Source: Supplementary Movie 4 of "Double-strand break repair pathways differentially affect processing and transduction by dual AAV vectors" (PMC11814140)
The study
The authors ask which human host-cell factors affect how recombinant AAV vector genomes are processed in the nucleus and expressed, including DNA repair factors such as Rad51, which the drug B02 inhibits.

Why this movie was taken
It is one of three vehicle-control movies (4-6, DMSO), to compare with B02-treated cells (1-3). Live U2-OS cells stably express LacI-mNeonGreen, a nuclear-targeted fluorescent protein that binds lacO DNA. Cells had DMSO for 8 h, then AAV2 vector (1e6 vector genomes per cell) carrying a lacO array (64 sites) and a CMV-mScarlet cassette. Only mNeonGreen is shown, in grey. Double-stranded vector genomes can bind many LacI molecules and appear as spots; unbound LacI is also in the nucleus. Single panel; maximum projection of a 10-micron stack, one frame every 6 min. Imaging began 4 h after vector; this file is a cropped excerpt whose exact start time is not given. The nucleus was computationally stabilised, so black edges probably come from alignment. No clock or scale bar is visible in the frames examined.

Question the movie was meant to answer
How does the LacI-mNeonGreen signal in the nucleus behave over time after vector is added, without the inhibitor?

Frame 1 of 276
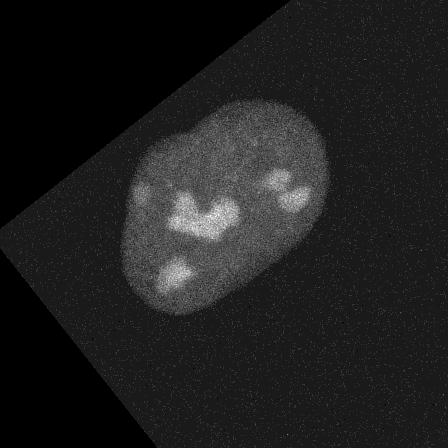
A single U2-OS nucleus is holding its LacI-mNeonGreen mostly in an unbound state, with no convincing compact spot to mark a vector genome that LacI can read. The nuclear targeting signal keeps the protein inside the envelope, so it fills the nucleoplasm evenly and leaves the cytoplasm almost dark. It also concentrates in several large, irregular bodies, one of them V-shaped. These are probably nucleoli: their size and lobed outlines fit, and basic nuclear-targeted proteins often collect there by binding RNA, although no nucleolar marker confirms it. They are far too broad to be single lacO arrays.

From other work, AAV2 is endocytosed, enters the nucleus and releases a single-stranded DNA genome. Host factors must make it double-stranded, by second-strand synthesis or by annealing of complementary strands, before it can be transcribed. LacI recognises only duplex operator, so an array of 64 sites should become a spot once converted; capsids still packaged and single-stranded genomes stay invisible. A few faint grains in the nucleoplasm are hardly above noise.

With only DMSO present, Rad51 is not inhibited, so this cell gives the baseline for when such spots arise, how bright they grow and whether they last.

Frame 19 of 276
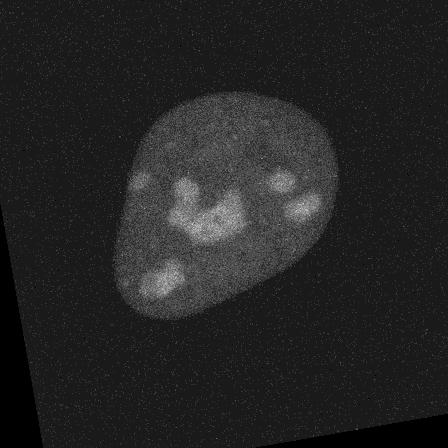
LacI may already be finding its first duplex targets in this nucleus over these roughly 108 minutes, though only as grains just above the nucleoplasm. One in the broad end recurs from about frame 7 to the present frame, and another between the lowest nucleolus-like body and the envelope is faintly visible from about frame 15. A third, beside the V-shaped body, flashes up around frame 13 and fades again. Recurrence in the same places makes the first two probable vector genomes rather than noise. They stay so weak that each is probably one or a few genomes, or only partly filled or partly double-stranded operator. If many more genomes are in the nucleus, most are probably still packaged or single-stranded.

The cell itself looks healthy and in interphase. Its envelope stays sealed to LacI while the early notch smooths out and the nucleus becomes rounder and about a sixth larger in projected area, probably as cytoskeletal forces shift during movement or spreading. The large bodies persist and reshape slowly, as liquid-like nucleoli do, which supports that identification. Their LacI signal and that of the nucleoplasm fall together by about a fifth, as a flattening nucleus, bleaching or both would produce, so LacI retention in them has hardly changed.

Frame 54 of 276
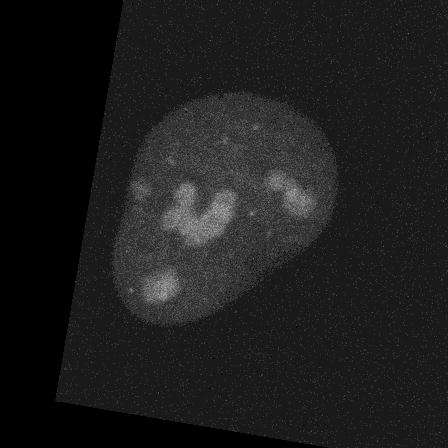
LacI is now finding lasting duplex targets: several vector genomes in this nucleus have probably become double-stranded over these 210 minutes. The spot between the lowest nucleolus-like body and the envelope can be followed through the interval and strengthens. One beside the V-shaped body, at first intermittent, holds from about a third of the way in. The broad end, which began with one faint grain, shows a pair from about frame 37, and fainter grains appear near the small peripheral body.

The staggered arrivals suggest that genomes convert independently. Each spot stays small and keeps roughly its place relative to the nucleoli, as confined DNA would, with no sign yet of large clusters. Arrival into focus is unlikely to be the main explanation in a projection through the whole nucleus, but whether conversion used second-strand synthesis or annealing is not shown.

The two neighbouring nucleolus-like bodies meet and appear joined, fitting liquid-like contact or fusion, though projection could overlap them. Overall LacI signal dims by about a quarter, probably through bleaching; a handful of such faint arrays could hardly deplete the pool.

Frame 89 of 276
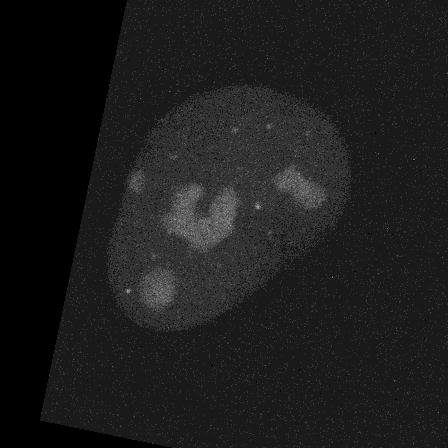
The vector genomes LacI found earlier are persisting as stable duplex DNA, with few clear additions over these 210 minutes. The spots beside the lowest nucleolus-like body and beside the V-shaped one remain in the same neighbourhoods and end sharper, and the pair in the broad end is still there. Fainter ones, one near the small peripheral body and one between the V-shaped body's spot and the envelope, come and go near detectability; two more grains in the current frame need confirming.

Brightness fluctuates rather than climbing steadily: the spot beside the V-shaped body is strong, weak, then strong again. Compaction of the array, or motion and sampling during the stack, could do this without loss of DNA. Part of the sharpening comes from a dimmer nucleoplasm, probably bleached, so I would not infer more copies per spot. Whether these genomes are transcribed is not shown.

The two touching nucleolus-like bodies look like a single bar for part of the interval. That fits fusion, but close contact or overlap in projection would look the same. The lowest body rounds up, as liquid-like nucleoli do.

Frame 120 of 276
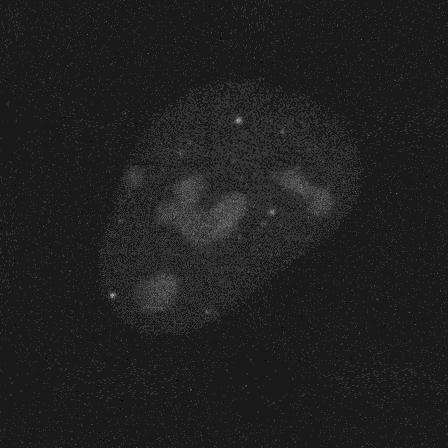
The vector genomes LacI found are staying duplex, and at least two are holding a stronger signal. Over these 186 minutes one member of the broad-end pair, the one nearer the small peripheral body, brightens, clearly so in the last ten frames or so, while its partner fades. The spot near the lowest nucleolus-like body weakens, then returns about twice as bright and closer to the envelope; the one beside the V-shaped body persists. Because free LacI keeps dimming, bleaching cannot explain the gains. More operator becoming double-stranded, genomes coming together or tighter packing of an array all could, and focus may contribute.

A faint grain near the envelope between the small peripheral and lowest bodies recurs through most of the interval, from about frame 91, probably a late conversion or one only now detectable against the dimmer nucleoplasm. Another, at the envelope across the nucleus's narrow end from the lowest body's spot, appears in the last several frames and needs confirming.

The nucleus broadens slightly and its remaining indentation smooths, perhaps with cell flattening. The elongated nucleolus-like body has a narrow waist, so it may be two touching nucleoli rather than one fused body; stretching or a changed orientation is also possible.

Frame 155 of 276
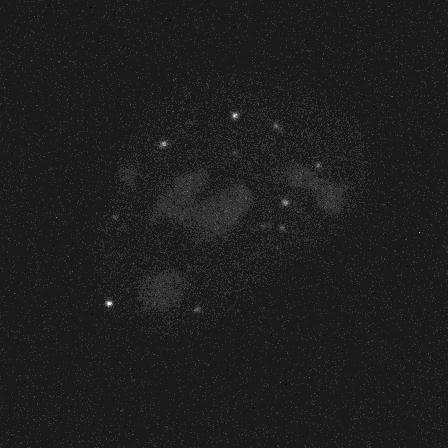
More vector genomes are clearly readable to LacI after these 210 minutes, so operator DNA is probably still becoming duplex many hours after the first arrays appeared. About ten spots now lie scattered through the nucleus, against roughly five clear ones before. Several had been faint grains already, and the dimmer nucleoplasm makes weak arrays easier to see, so not all are new conversions. Between the broad end and the small peripheral body, two faint grains sit side by side, then from about frame 137 a single spot stands there and strengthens. Two genomes may have come together, or one may have gained duplex operator while the other faded; projection cannot separate these. A grain beside the elongated nucleolus-like body, intermittent at first, holds from about frame 143, and one or two weak companions move toward and away from the spot beside the V-shaped body without lasting fusion. The grain at the envelope across from the lowest body recurs throughout, confirming it.

The broad-end and envelope spots brighten by roughly half or more while free LacI fades markedly, so bound signal rises against probable bleaching. Tighter array packing remains possible. The elongated body keeps its waist, as two touching nucleoli would.

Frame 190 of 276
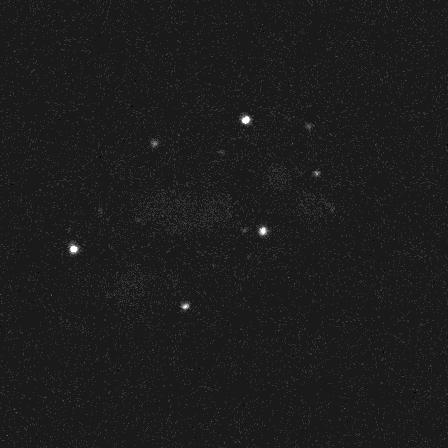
Duplex vector DNA is now holding far more LacI, but mainly at four sites, so these genomes are probably being joined, clustered or copied rather than newly converted one by one. Beside the V-shaped body, a companion meets the established spot by frame 158. The two part and touch repeatedly, are still a resolved doublet at 170-174, and one bright spot remains from about 180. Just after they merge the signal is close to the pair's sum, as joining would give, but by the present frame it has almost doubled again, so something more is adding bound LacI. This is the clearest sign of genomes coming together, though projection cannot prove linkage; in other work host repair proteins turn AAV genomes into concatemers (PMC2765622). The broad-end, envelope and once-faint lower spots brighten without a visible partner, which would fit unseen joining, DNA amplification or tighter packing. The spot near the small peripheral body does not gain, so the behaviour is local.

Free LacI nearly disappears as these spots grow, so binding is probably now drawing down a pool already reduced by bleaching or falling supply. In another control cell of this set, free LacI vanishes within about 3 hours while bound signal rises at least tenfold, and a neighbouring nucleus still keeps its own, so bleaching alone is a poor explanation.

The V-shaped body flattens into a bar and the elongated one separates in two, arguing against full fusion. The envelope spot shifts outward, probably as the nucleus reshapes.

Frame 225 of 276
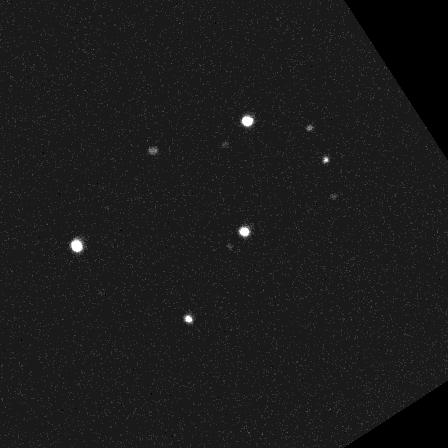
Duplex vector DNA keeps gathering LacI at the same few sites over these 210 minutes. The envelope and broad-end spots grow most, the one beside the V-shaped body gains and then levels off, and the lower one gains less. No bright spot absorbs a visible partner, and the companion near the V-shaped body's spot stays separate, so merging of visible spots cannot explain this growth. DNA amplification, unseen genomes joining, or newly made LacI filling open operators could. Recombinant AAV lacks Rep, so amplification would have to rely on host enzymes. Saturated centres prevent copy-number estimates.

Free LacI falls below detection by about frame 202, taking the nucleolus-like outlines with it, so nucleoli have lost their label but need not have dissolved. Rising bound signal strengthens the depletion reading. Weaker arrays persist and one peripheral spot brightens, showing retention rather than wholesale loss.

The spots keep roughly the same arrangement although alignment had to turn the image by over 50 degrees, so the nucleus, or the whole cell, probably rotated.

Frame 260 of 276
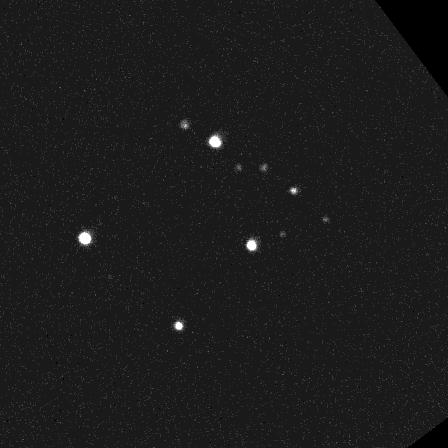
The duplex vector DNA is mostly being held now, with only slow further gains. Over these 210 minutes the same four sites keep most of the bound LacI, and about six weaker arrays persist beside them. The large spots broaden far less than before, and saturated centres could hide more. The lower spot, the least saturated of the four, still gains about a fifth, and two weaker arrays rise by roughly a quarter to a half. Free LacI stays undetectable, so newly made LacI is probably being captured as it appears, and supply may now limit growth; more duplex operator is equally possible.

What changes most is their arrangement. After about frame 248, a weak array more than halves its distance to one of the two brightest spots, and other weak arrays shift toward the nuclear interior, while the other three bright spots move little. Such coordinated regional movement probably reflects nuclear reshaping or tilting seen in projection. Without nucleoplasmic LacI, the envelope cannot confirm this.

A weak companion appears to pass from one side of the spot formed beside the V-shaped body to the other by frame 254 without fusing, if it is the same genome. Proximity alone therefore does not guarantee joining.

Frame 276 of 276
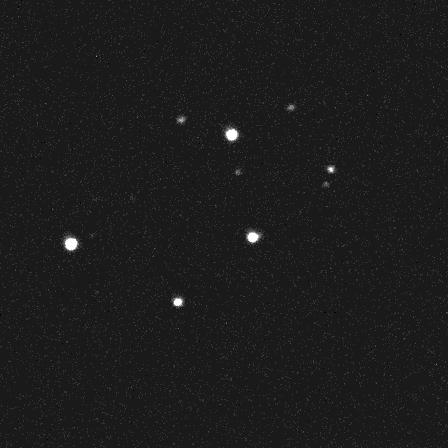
Duplex vector DNA stays bound by LacI to the end, while the nucleus carrying it probably changes shape or tilt. The same four sites hold most of the signal, with no clear growth over these 96 minutes, and free LacI stays undetectable.

The weak array that had closed on one of the brightest spots draws back within about 30 minutes, then stays nearby at a varying distance without merging. Other weak arrays shift outward. The four bright spots also spread slightly along one axis and draw together along another, so the deformation involves the whole nucleus and not one region. Such changes make the earlier approach look like geometry, not genome joining.

Two weak arrays come close by frame 268 and remain a resolved pair. The companion of the spot beside the V-shaped body touches it one frame before the end, and in the last frame that spot bulges on the same side. Overlap is the simplest reading; joining could not be told from it here.

In this control cell, then, staggered arrays last for many hours and a few become dominant. Joining is plausible at one site, but copy number and transcription remain unknown.

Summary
AAV delivers single-stranded DNA. In other work, host factors make it duplex (PMC2765622), and only then can LacI bind its lacO array. Times here run from the start of the excerpt.

At first this U2-OS nucleus held LacI-mNeonGreen mostly unbound, in the nucleoplasm and in probable nucleoli. Faint grains recurred within the first 2 h, and by 5.3 h several compact spots had appeared at staggered times, so genomes probably became duplex independently. About ten spots were visible at 15.4 h, and the brighter ones were gaining signal while free LacI faded. Between about 15.7 and 18 h two spots beside the V-shaped nucleolus-like body touched repeatedly and became one. That spot then grew beyond the pair's sum, and three other sites brightened strongly without a visible partner. Free LacI fell below detection by about 20 h. Four sites dominated at 22.4 h. From then to 27.5 h growth was slow: weaker and less saturated arrays gained roughly a fifth to a half, saturation hid any larger gains, and the nucleus probably changed shape or tilt.

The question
Without the inhibitor, LacI signal moves from a diffuse nuclear and nucleolus-like pattern into discrete, long-lasting spots. Frame 1 shows the diffuse state, frame 54 the first small spots, frame 155 about ten spots over a fading background, and frames 225 and 276 four dominant spots with weaker ones. The two other control cells follow the same sequence, each on its own timetable.

The movie answers this clearly for the pattern, but only partly as a measurement. Saturated centres hide late growth, bleaching is uncorrected, and the start time is unknown. It cannot give copy number, separate second-strand synthesis from annealing, or show transcription. The same diffuse-to-spot sequence also occurs in single B02-treated cells, so any effect of B02 or role of Rad51 needs counts and timing from many cells.

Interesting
Growth is very unequal: four sites dominate while neighbouring arrays stay weak (frames 155 to 225). The inequality is clear, but its cause is not. The authors describe these movies as showing vector genome concatenation, which fits, but local DNA amplification or tighter packing could also contribute. Inhibiting DNA polymerases, alongside EdU labelling and calibrated DNA FISH with unsaturated imaging, would test copying; long-read sequencing would test for concatemers.

Free LacI vanishes in two stages. Most of it fades before frame 155, while arrays are still small, which suggests bleaching or falling supply. The last of it goes as the spots grow fastest. Titration by arrays is then likely: in another control cell free LacI vanishes within about 3 h as bound signal rises at least tenfold, and a neighbouring nucleus still keeps its own. The late slowing could therefore reflect LacI supply rather than DNA. Uninfected cells under identical illumination, IPTG release of bound LacI and cells with more LacI would measure each share.

Two spots become one near the V-shaped body, whereas other close arrays stay apart, so proximity may not suffice for joining. Confidence is low to moderate because this is a projection. Three-dimensional tracking of vectors carrying lacO or tetO would show lasting co-movement, and junction PCR could detect physical linkage.

